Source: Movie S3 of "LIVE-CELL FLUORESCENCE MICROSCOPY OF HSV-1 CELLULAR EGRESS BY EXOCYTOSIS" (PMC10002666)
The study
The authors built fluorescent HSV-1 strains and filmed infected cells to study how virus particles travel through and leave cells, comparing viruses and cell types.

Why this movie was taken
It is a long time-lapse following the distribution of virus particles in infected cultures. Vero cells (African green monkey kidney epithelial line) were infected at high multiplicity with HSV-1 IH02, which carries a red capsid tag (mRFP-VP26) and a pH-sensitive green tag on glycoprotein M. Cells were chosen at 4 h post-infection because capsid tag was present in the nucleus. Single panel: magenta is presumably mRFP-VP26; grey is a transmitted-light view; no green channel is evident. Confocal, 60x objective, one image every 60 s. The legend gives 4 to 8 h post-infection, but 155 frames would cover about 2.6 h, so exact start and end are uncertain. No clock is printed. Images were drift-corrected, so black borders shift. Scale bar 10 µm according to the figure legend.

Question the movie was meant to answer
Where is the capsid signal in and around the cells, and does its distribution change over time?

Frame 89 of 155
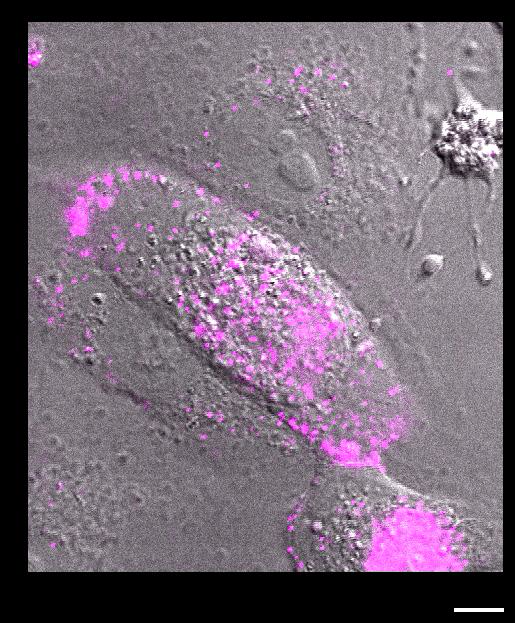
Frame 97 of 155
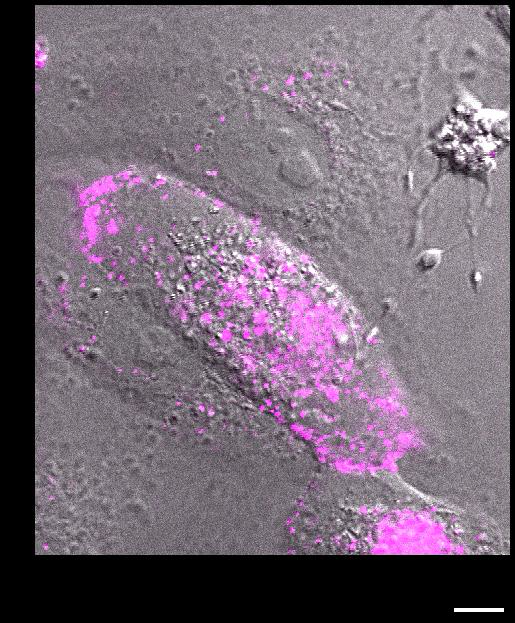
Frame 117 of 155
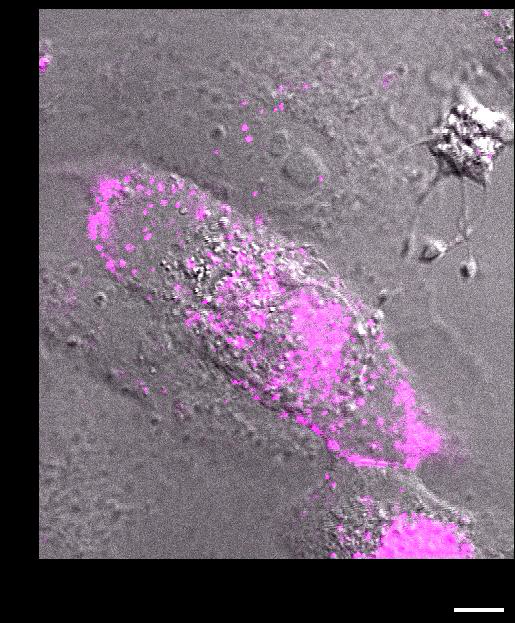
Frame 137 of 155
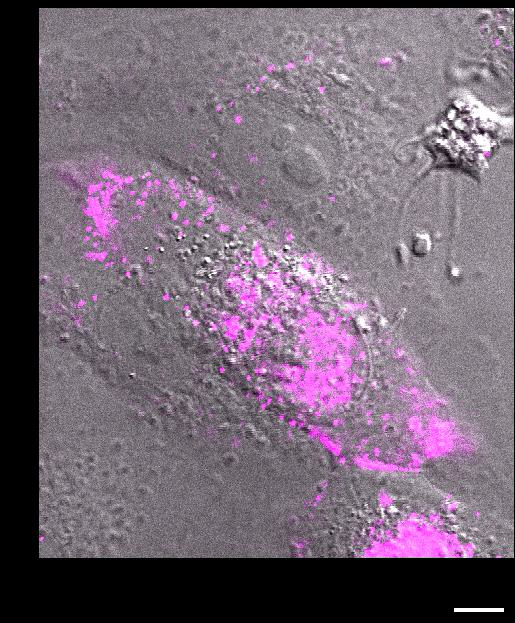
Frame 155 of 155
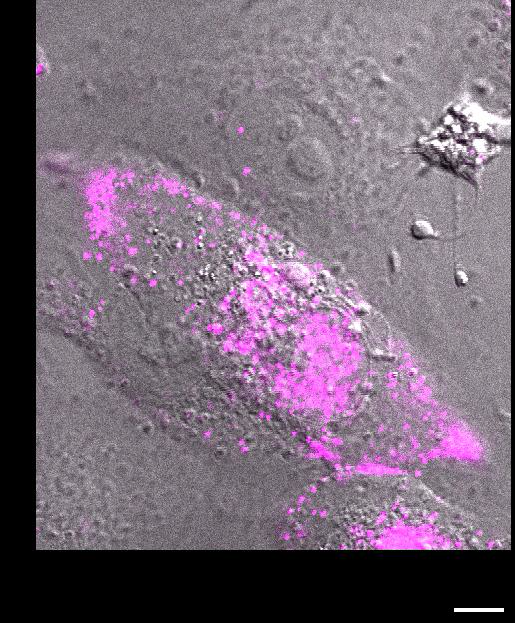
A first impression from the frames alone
The main peripheral virus deposit moves to a newly protruding tip. Seen: early VP26 collects at the far edge while that edge advances. After about frame 97 a new tip beside the contact extends and becomes densely loaded, while the contact band thins and the far edge stops advancing. Known: secretory carriers can be directed to protrusive or adherent edges in Vero cells. Inference: egress sites may follow the cell's current polarity, so a change in migration axis would redirect virus release. Virus might instead promote the protrusion, or stick there after release.

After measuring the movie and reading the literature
Virus builds up in a newly extending tip
In the one herpes-infected cell that could be measured, a margin already holding virus begins to extend about 80 minutes into the movie and then gains most of the new edge signal, while the older deposit at the opposite end stays and remains the largest.

The evidence is one cell and one change of direction, and the tests that would show redirected egress cannot be run here: there is no second switching cell, no exocytosis channel and no microtubule or Rab6 marker.

Capsid signal gathers at three margins: the far upper-left end, the contact with the lower cell, and the free right margin beside it. The first reader proposed that the main deposit moves to a new tip on the right margin because egress follows polarity.

The tip is real. Corrected on an uninfected neighbour, the right margin is nearly still at frames 25-80 and then extends, about 17 µm by its magenta outline but only about 8 µm by transmitted-light texture along one line, with a second line unclear. From about frame 91 to the end the right region gains 169 thousand units, the far end 36 and the contact 12; ground-fixed boxes agree to frame 135.

"Moves" is wrong. The far deposit stays and is still the largest, 47% against 37%. The contact band narrows but lengthens at a nearly constant total. Motion starts about frame 80-85, not 97, and the right margin was already loaded before it moved.

Does loading follow edge motion? Partly, perhaps. The far edge withdraws 4-5 µm while the tip extends, and during clear withdrawal it stops gaining or loses signal. Advancing intervals gained in 10 of 10 cases, still ones in 9 of 10, withdrawing ones in 2 of 4, but the rank correlation is weak (0.28, p 0.19). So an edge need not advance to load; advance may help. A jump in far signal around an abnormal frame 82, during a field shift, is probably a focus or acquisition effect and is not counted as biology. The shift falls at the onset of the protrusion, which weakens timing, but the tip goes on filling for an hour.

Movie S4 offers an advancing, loading corner by eye, but its corrected measurement failed, so there is no measured repeat.

The paper already arrows this margin and tip in Fig. 9A and says that dynamic protrusions collect virus with a plus-end kinesin. Rab6a marks such sites without productive infection, and secretion hotspots beside adhesions are known without virus. My reading is that ordinary secretory routes supply several favoured margins and that one of these became the main sink as it protruded. That cause is inferred. What I did not find in print is the change in which site gains most. It is a small addition, worth testing by inducing protrusion with the exocytosis reporter on.

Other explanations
1. Loading follows current edge motion. For: in 10-frame steps from two sites, omitting starts between frames 71 and 89, 10 of 10 advancing, 9 of 10 still and 2 of 4 withdrawing intervals gained signal (medians 2.36, 1.31, 0.27/min); the far edge stops gaining as it withdraws and gains again as it recovers. Against: still edges load; rank correlation only 0.28, p 0.19 (24 site-intervals, not independent), and 0.14, p 0.66, in 12 coarser intervals, which include the frame-82 jump. Cross-correlation peaks at +15 to +21 min but on single trending series. As a bias 25%, included in part in the best explanation; as a strict rule about 5%.
2. Old deposit moved to the tip. Far and contact totals do not fall overall, though far dips 319 to 297 at frames 86-117, so a small transfer is not excluded. Under 5%. Spread from the adjoining right margin is also possible.
3. Virus drives the protrusion. Virus was there first, but an equally loaded contact did not protrude. About 5%.
4. Released virus carried or stuck at the spreading edge. Cannot be tested. About 15%.
5. Focus, registration or clipping. Onset coincides with the field shift, and the far jump at frame 82 probably is such an effect. It does not explain an hour of further extension and filling at the tip. About 5% for the tip.

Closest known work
Nearest: PMC10002666 (opened), the source: same cell with the tip arrowed, and dynamic protrusions co-accumulating virus stated. Left as new: only the change in which site gains most, with the old deposit kept, in one cell.
PMC10883806 (opened, passages): published version; same wording, no edge-motion analysis in the passages returned.
PMC11406995 (opened, passages): Rab6a and HSV-1 at corners, extensions and junctions; Rab6a also without productive infection; no new protrusion followed in the passages returned.
PMC6605799 (opened, passages): RAB6-dependent secretion hotspots beside focal adhesions; no virus; could not follow adhesion birth with exocytosis.
PMC7710357 (opened, passages): kinesins bring Rab6 vesicles to the periphery and to fresh microtubule ends, and this is suggested to direct secretion to a leading edge; no virus.
Searches for virus release redirected to a new leading edge gave no direct match. The source's reference 22 on adherent-edge clusters was not found and not read.

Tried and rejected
Changed since the first version: I had said that the far edge gained while withdrawing and that most of its gain came during advance. Both were wrong. The first rested on an interval spanning the jump at frame 82; clear withdrawal brought no gain. By frame 41 the far edge had made a little under half of its final gain (61 to 196 of 376). I had also said that a still contact line loads in Movie S4: that is an impression by eye, and the box measures do not support it.
Also rejected: transfer from far edge or contact; start at frame 97; contact losing virus; repeated frames; debris and left nucleus as drift references.

